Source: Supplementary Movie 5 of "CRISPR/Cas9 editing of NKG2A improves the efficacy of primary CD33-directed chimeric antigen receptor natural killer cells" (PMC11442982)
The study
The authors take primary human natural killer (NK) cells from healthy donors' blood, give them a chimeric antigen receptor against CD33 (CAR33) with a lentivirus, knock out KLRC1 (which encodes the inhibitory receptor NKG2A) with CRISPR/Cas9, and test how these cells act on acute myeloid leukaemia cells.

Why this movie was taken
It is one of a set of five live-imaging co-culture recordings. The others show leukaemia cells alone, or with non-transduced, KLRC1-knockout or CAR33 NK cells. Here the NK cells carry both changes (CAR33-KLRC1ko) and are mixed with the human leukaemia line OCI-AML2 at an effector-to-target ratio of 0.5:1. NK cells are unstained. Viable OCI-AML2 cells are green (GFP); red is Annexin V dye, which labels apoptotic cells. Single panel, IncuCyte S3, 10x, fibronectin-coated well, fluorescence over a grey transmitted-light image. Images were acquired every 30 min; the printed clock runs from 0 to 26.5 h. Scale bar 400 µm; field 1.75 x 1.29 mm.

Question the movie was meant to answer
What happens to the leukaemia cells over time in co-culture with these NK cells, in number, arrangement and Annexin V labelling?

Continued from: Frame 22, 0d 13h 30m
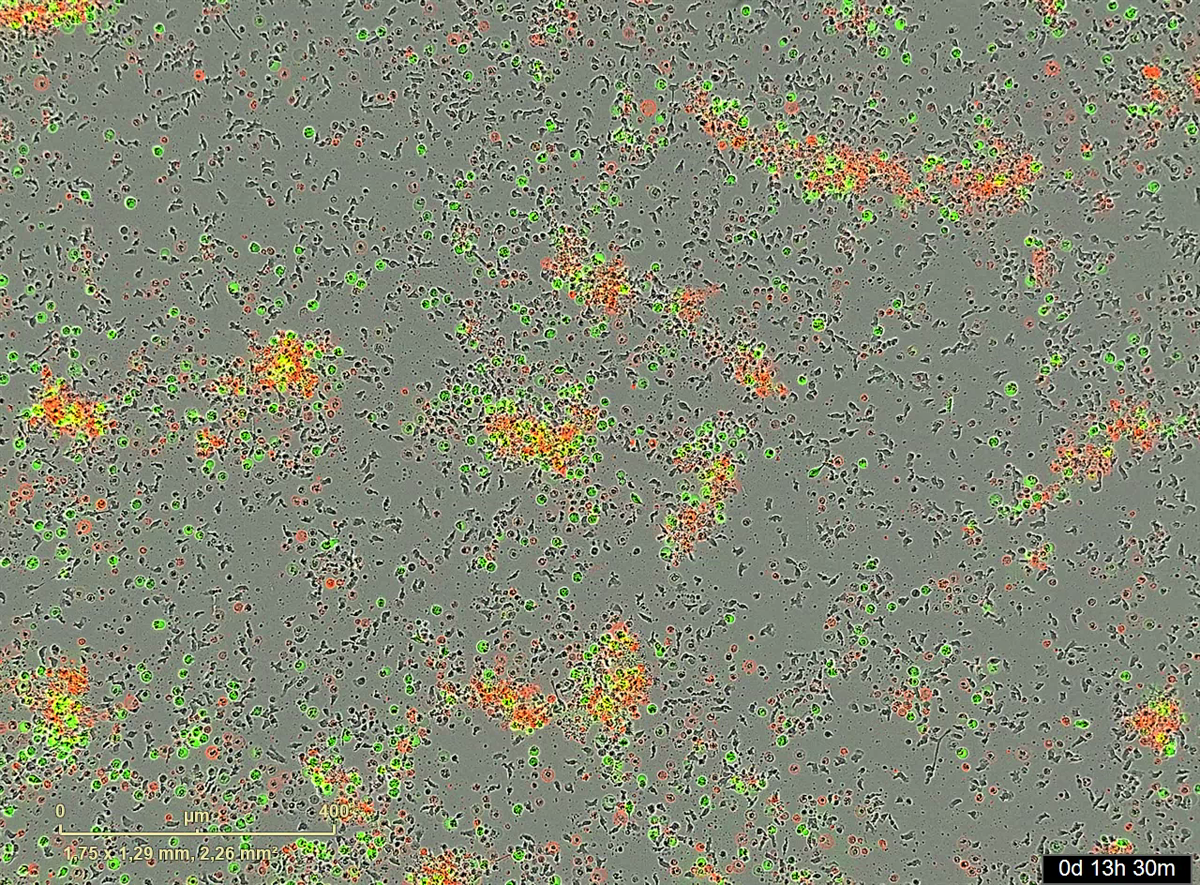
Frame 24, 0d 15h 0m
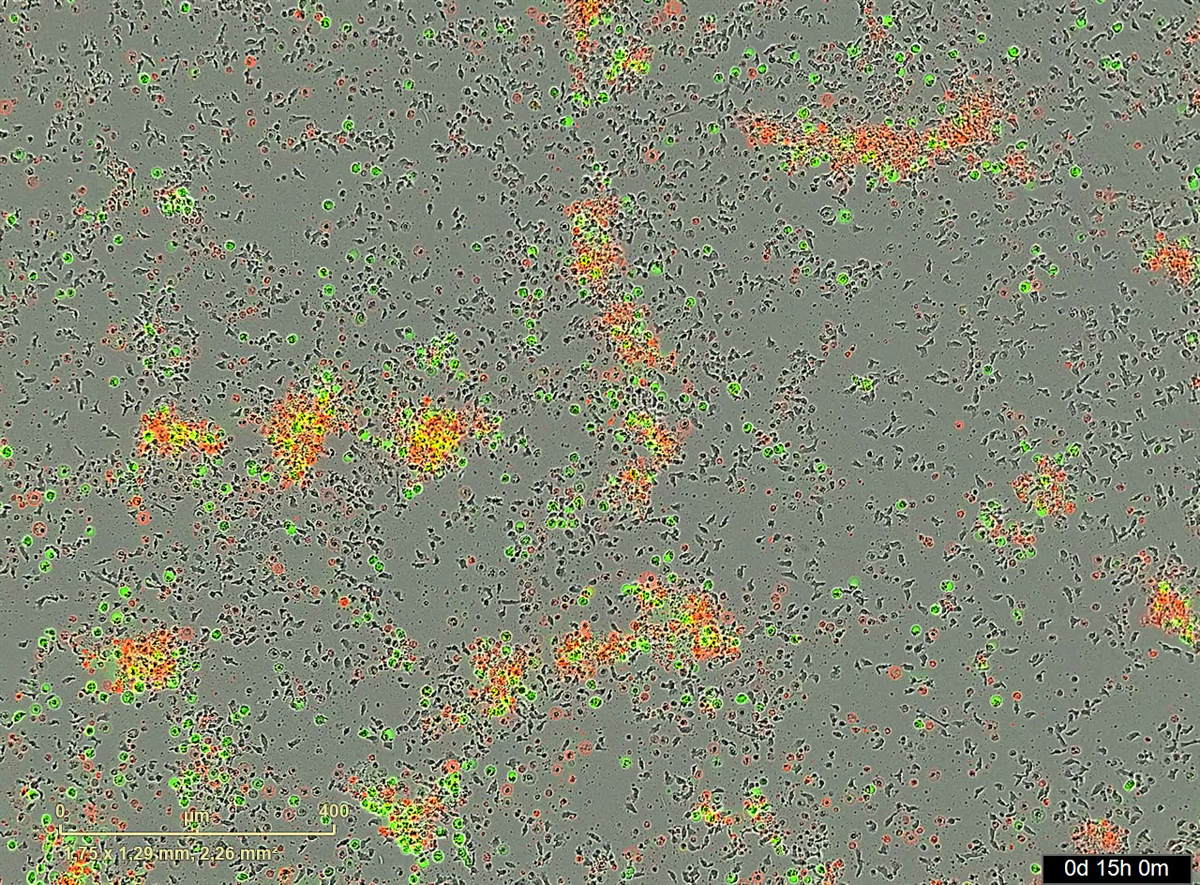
The NK cells are now using up the viable leukaemia cells around existing aggregates. The central aggregate, ringed by GFP-positive cells at 13.5 to 14 h, is compact by 15 h, with strong GFP and Annexin V overlap and only a sparse fringe of free targets. The long upper-right aggregate shortens and becomes mostly Annexin V-positive, keeping few GFP-positive cells, and the lower-left one also loses much of its GFP-rich surround. These local losses are probably killing, although some cells may have dispersed.

The central aggregate moves toward two left-hand aggregates as they approach it, each by roughly 100 to 150 µm. This opposed motion rules out stage shift alone, leaving NK pulling or uneven flow. Small groups of GFP-positive and unlabelled cells, still with little Annexin V, and a GFP-rich cluster near the lower edge suggest gathering continues ahead of death. Elongated NK cells remain widespread, so leukaemia cells are thinning faster than visible effectors.

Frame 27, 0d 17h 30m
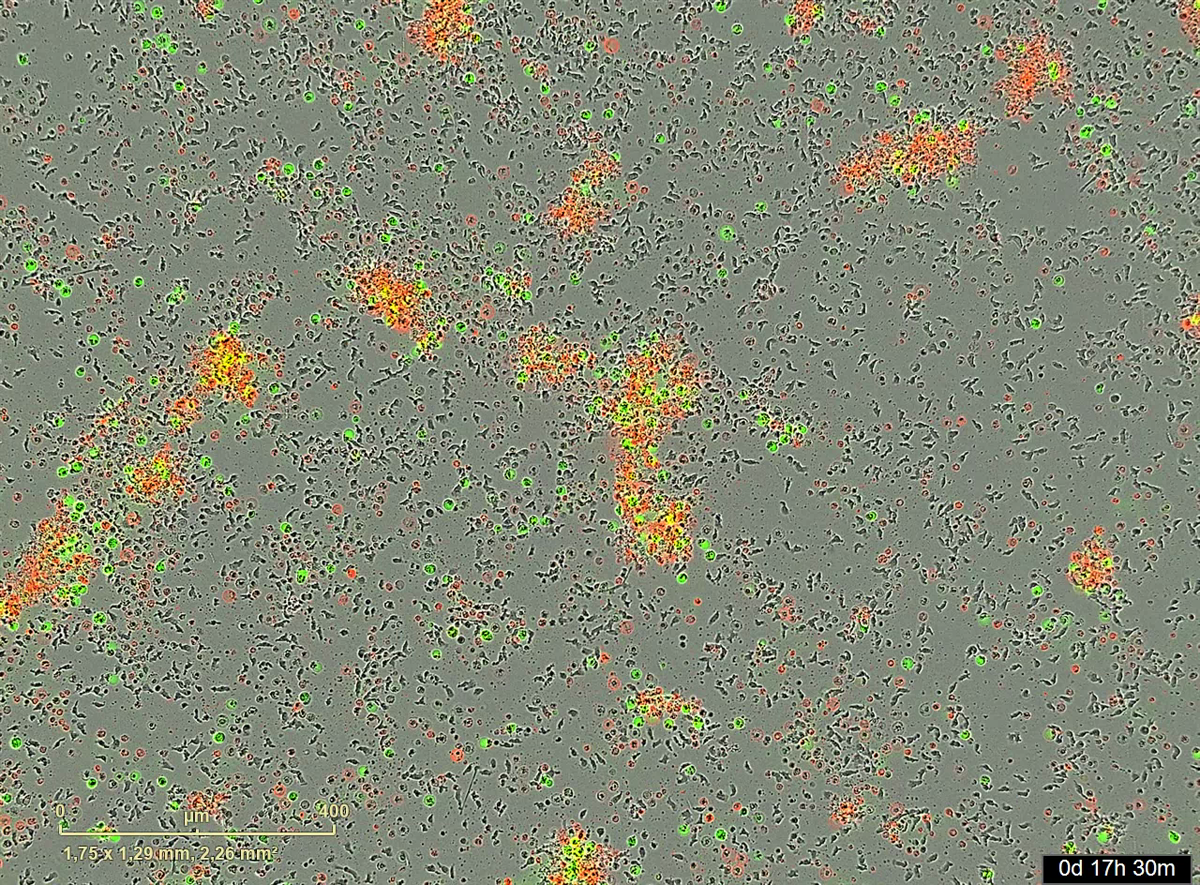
The NK cells and dying leukaemia cells are joined in adhesive networks that form and break within about an hour, while viable targets in them keep dwindling. The lower aggregate links with the central chain into one long strand by 16 h, which shortens and thickens by 17.5 h, as expected if NK cells pull through cell-cell contacts, though flow could fold it too. The two left-hand aggregates join, then apparently separate again. The former central aggregate moves away instead of fusing with them, so their 15 h approach was temporary, and the upper-right band splits in two.

That former central aggregate loses much of its GFP overlap and becomes mainly Annexin V-positive, consistent with dying targets leaking GFP. GFP-negative, Annexin V-positive bodies could also include some dead NK cells. Isolated GFP-positive survivors are sparser but persist among widespread NK cells. The lower-left loss is partly apparent, because a whole aggregate left the field there.

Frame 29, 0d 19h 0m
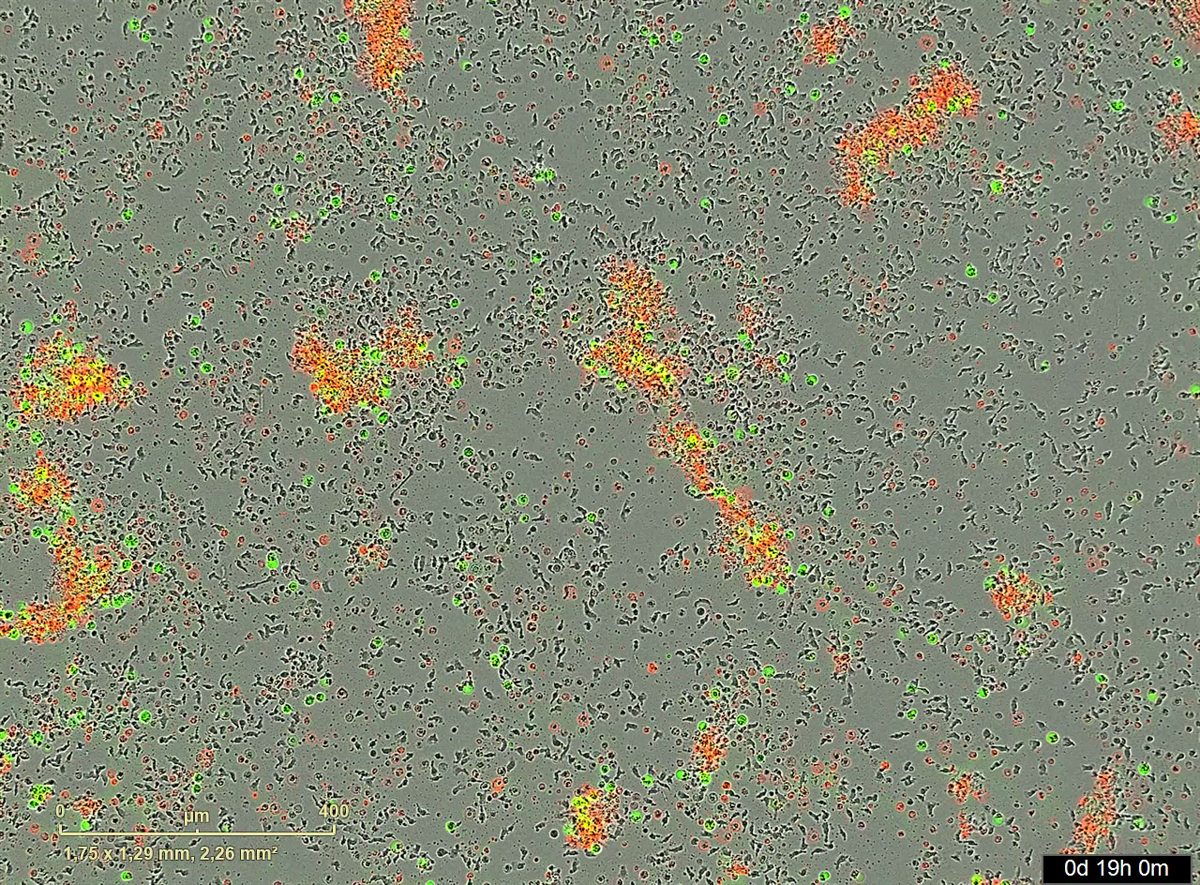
The NK cells and leukaemia cells keep exchanging partners between aggregates while the pool of intact targets continues to shrink, by about a fifth in this hour and a half, close to the fractional rate of earlier hours. The two upper-right segments have rejoined by 18.5 h, so their split was temporary. The central strand, which I read as contracting, stretches into a thin neck and has almost parted near its middle by 19 h. Its upper part meanwhile captures the aggregate above it, first through a sparse bridge of cells and then as a compact mass. The mainly Annexin V-positive aggregate to its left fuses with a smaller cluster, mostly in the last half hour, with GFP-positive cells lodged where they meet.

Neighbouring clusters move unequally, and some appear to reverse direction, which fits uneven flow pulling on weak cell-cell contacts, with NK traction probably adding local tension. Death within aggregates changes little: the upper-right one stays mostly Annexin V-positive, while others keep GFP-positive patches and fringes. Scattered GFP-positive survivors remain among abundant NK cells, so leukaemia clearance is still incomplete.

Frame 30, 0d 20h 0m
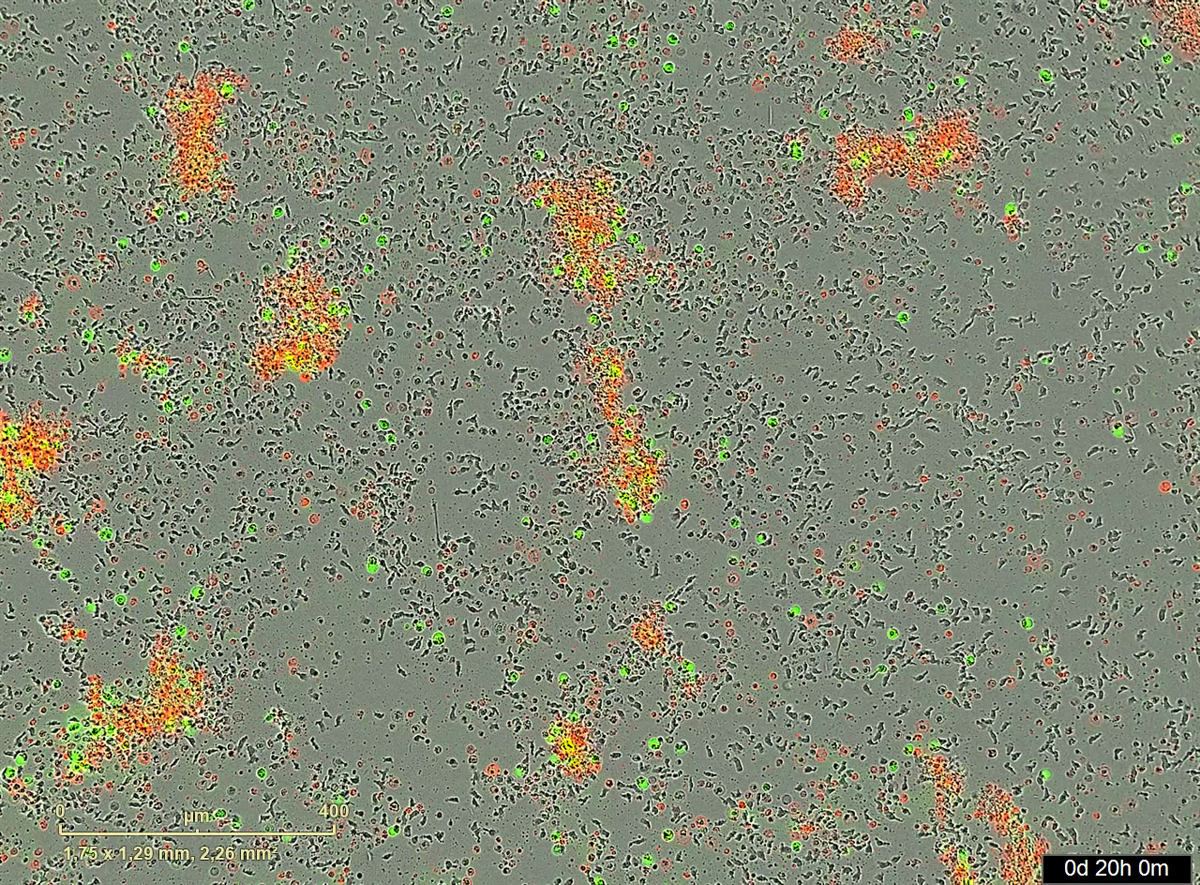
The NK cells keep removing targets at much the earlier fractional pace, about 15% of the remaining GFP-positive cells in this hour, while the visible rearrangement is now mostly transport. The aggregates in the left and central field circulate: those at the top move leftward, those at the left edge move down, the lower-left one moves inward and down, and the central ones move upward. Small clusters follow the same path, and what is probably the top aggregate travels almost 300 µm in an hour. Such a swirl fits circulating medium far better than NK crawling or stage drift, so flow probably dominates transport here.

Adhesion decides what survives it. The central strand's thin neck gives way, while its lower lobes stay joined and shorten. The fused V-shaped aggregate rounds into one compact mass, perhaps tightened by NK traction. The upper-right aggregate bends but holds.

Most aggregates remain rich in Annexin V, with patches of GFP overlap and some GFP-positive cells on their fringes. Sparse GFP-positive survivors persist among widespread NK cells, so clearance remains incomplete.

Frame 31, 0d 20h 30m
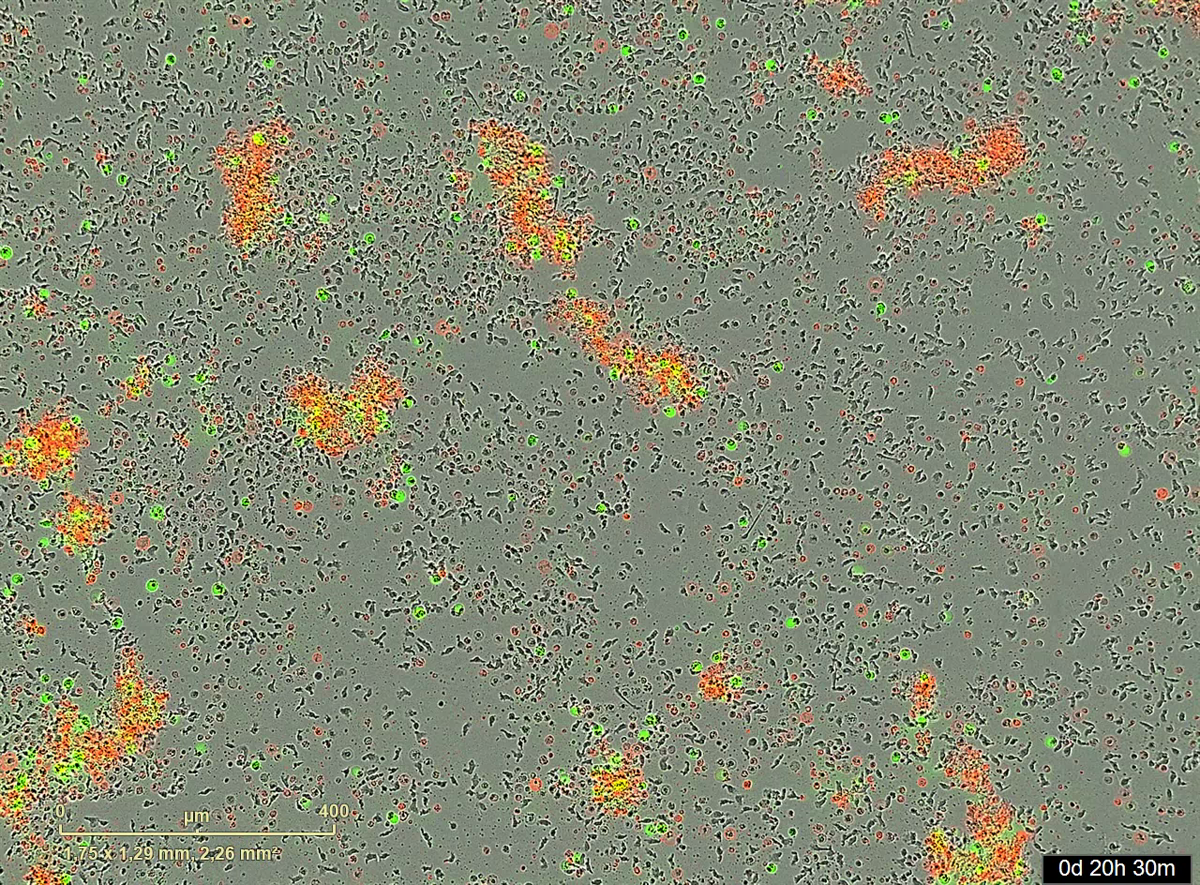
The NK cells and leukaemia cells are still being carried mainly by flow, with no clear new wave of death. The counterclockwise circulation persists among the left and central aggregates: the upper-left one and the one below it move down and toward the centre, while the two central ones move up or up and leftward, mostly by about 100 to 140 µm. The upper-right aggregate shifts the other way, so stage movement cannot explain the pattern.

Cell-cell adhesion lets the aggregates deform without fully breaking. The lower central strand swings from upright to oblique with its lobes still joined. The aggregate that had rounded up opens into two lobes again, so that compaction was reversible and was weaker evidence for NK tightening than I suggested.

Annexin V still dominates most aggregates, with GFP overlap and GFP-positive cells in or beside them. Sparse GFP-positive survivors remain among abundant, elongated, probable NK cells, so half an hour of mixing brought no obvious further clearance.

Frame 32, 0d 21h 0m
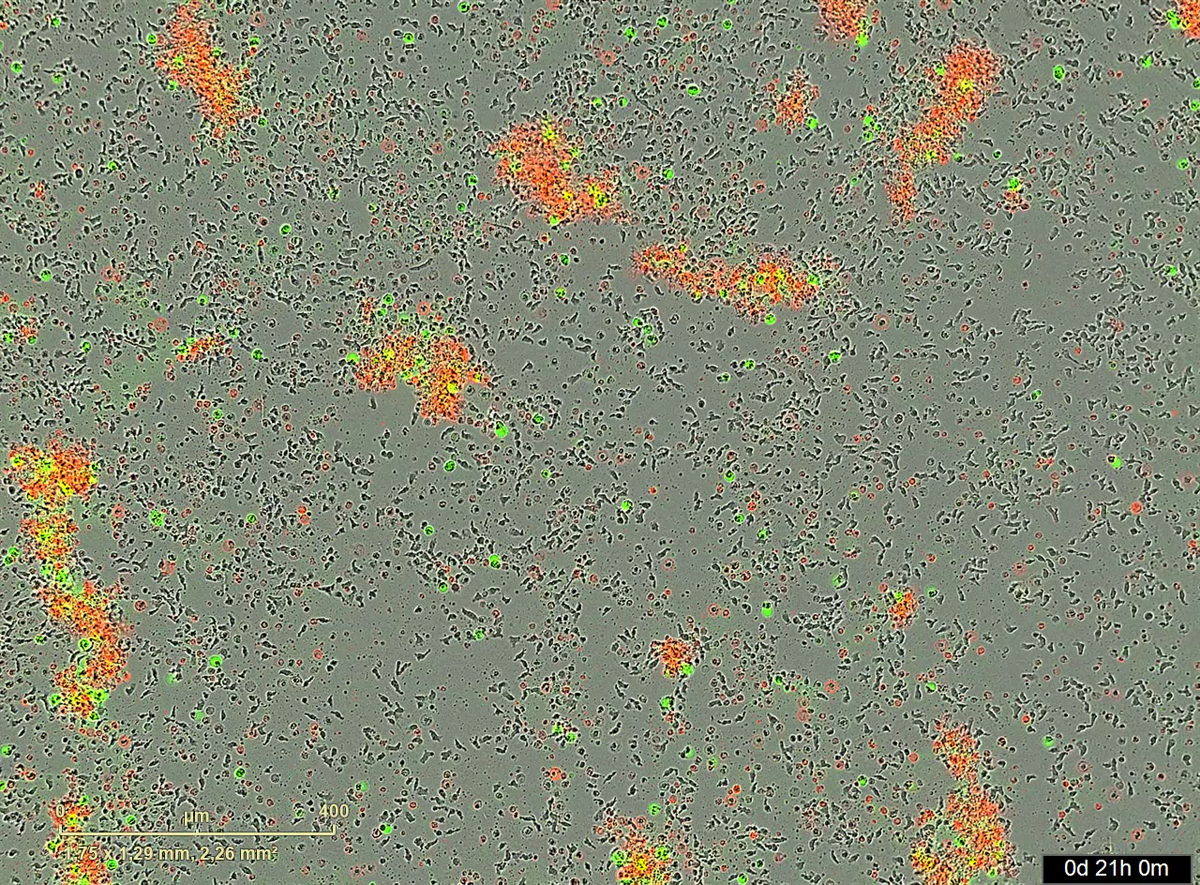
The NK cells and leukaemia cells are still mostly being redistributed, without a clear new wave of death, but the transport pattern has changed. The upper-left aggregate, which had been heading down and inward, probably now moves up and outward by almost 200 µm. The lower central strand travels about 180 µm up and to the right. Others nearby move left or down, so the circulation is unstable rather than one lasting swirl.

Where transport brings aggregates together, adhesion can join them: the lower-left one probably moves up and links with the two above it into a long, continuous chain. The two-lobed aggregate turns or refolds until its notch faces down, and GFP-positive and unlabelled cells with little Annexin V border its upper side, probably leaving fresh targets within NK reach. The central strand swings nearly horizontal without parting.

Annexin V still dominates most aggregates, but GFP-positive patches and scattered survivors persist among abundant elongated NK cells, with slightly fewer survivors than half an hour earlier.

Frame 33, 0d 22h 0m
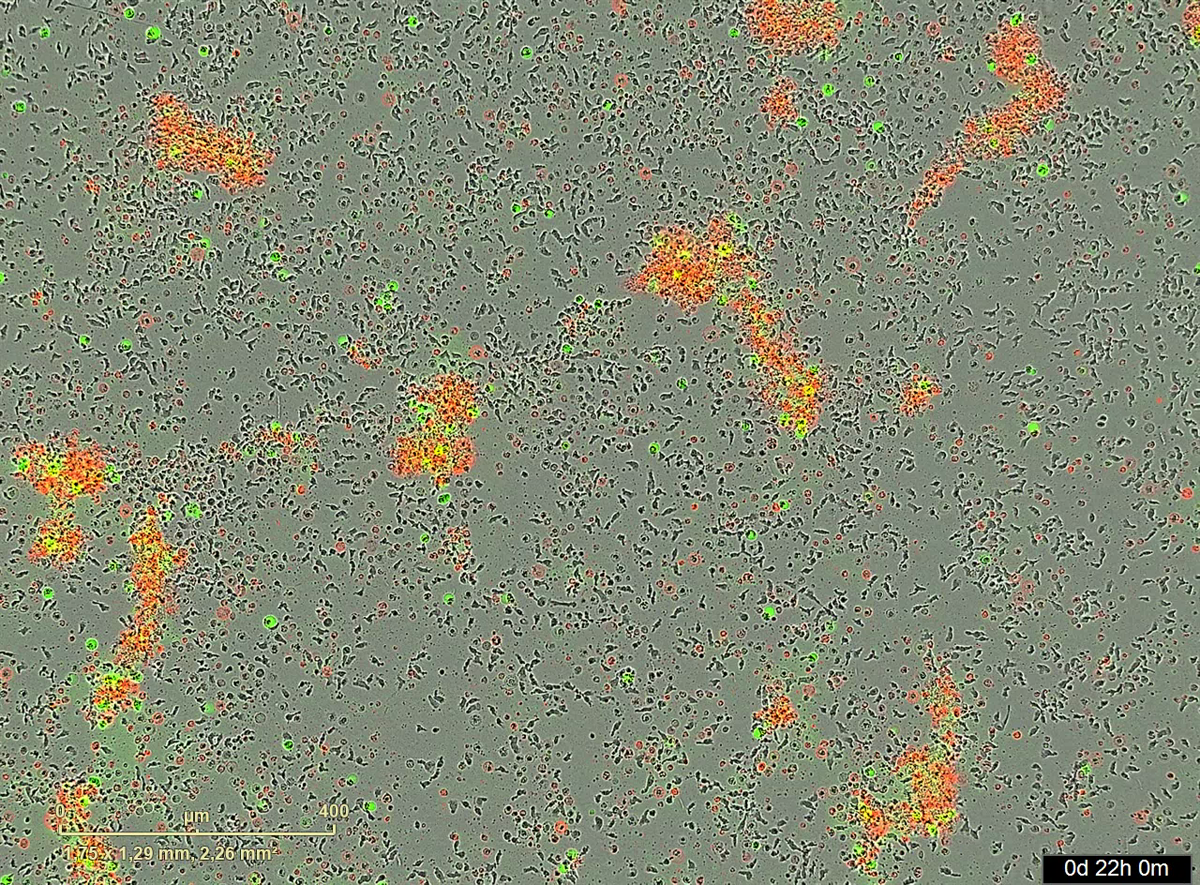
The NK cells and leukaemia cells are still trading partners between aggregates, while the free targets go on being removed. The upper central aggregate, carried roughly 240 µm right and down, meets the near end of the central strand and joins it as a compact head. The strand tilts downward behind it but stays attached. The long left-hand chain meanwhile separates into an upper pair and a lower strand, so its 21 h linkage was temporary. The upper-right aggregate bends and draws out a thin tail, as expected if uneven flow pulls on weak cell-cell contacts; NK traction may contribute.

The two-lobed aggregate turns upright, and GFP-positive cells now sit in the notch between its Annexin V-rich lobes, probably within NK reach but not yet all dying. GFP-positive survivors fall by about a fifth this hour, leaving fewer than two-thirds of those present at 19 h, while elongated NK cells remain abundant. Clearance therefore continues without an abrupt wave of death, although the bottom-centre cluster has probably left the field rather than been killed.

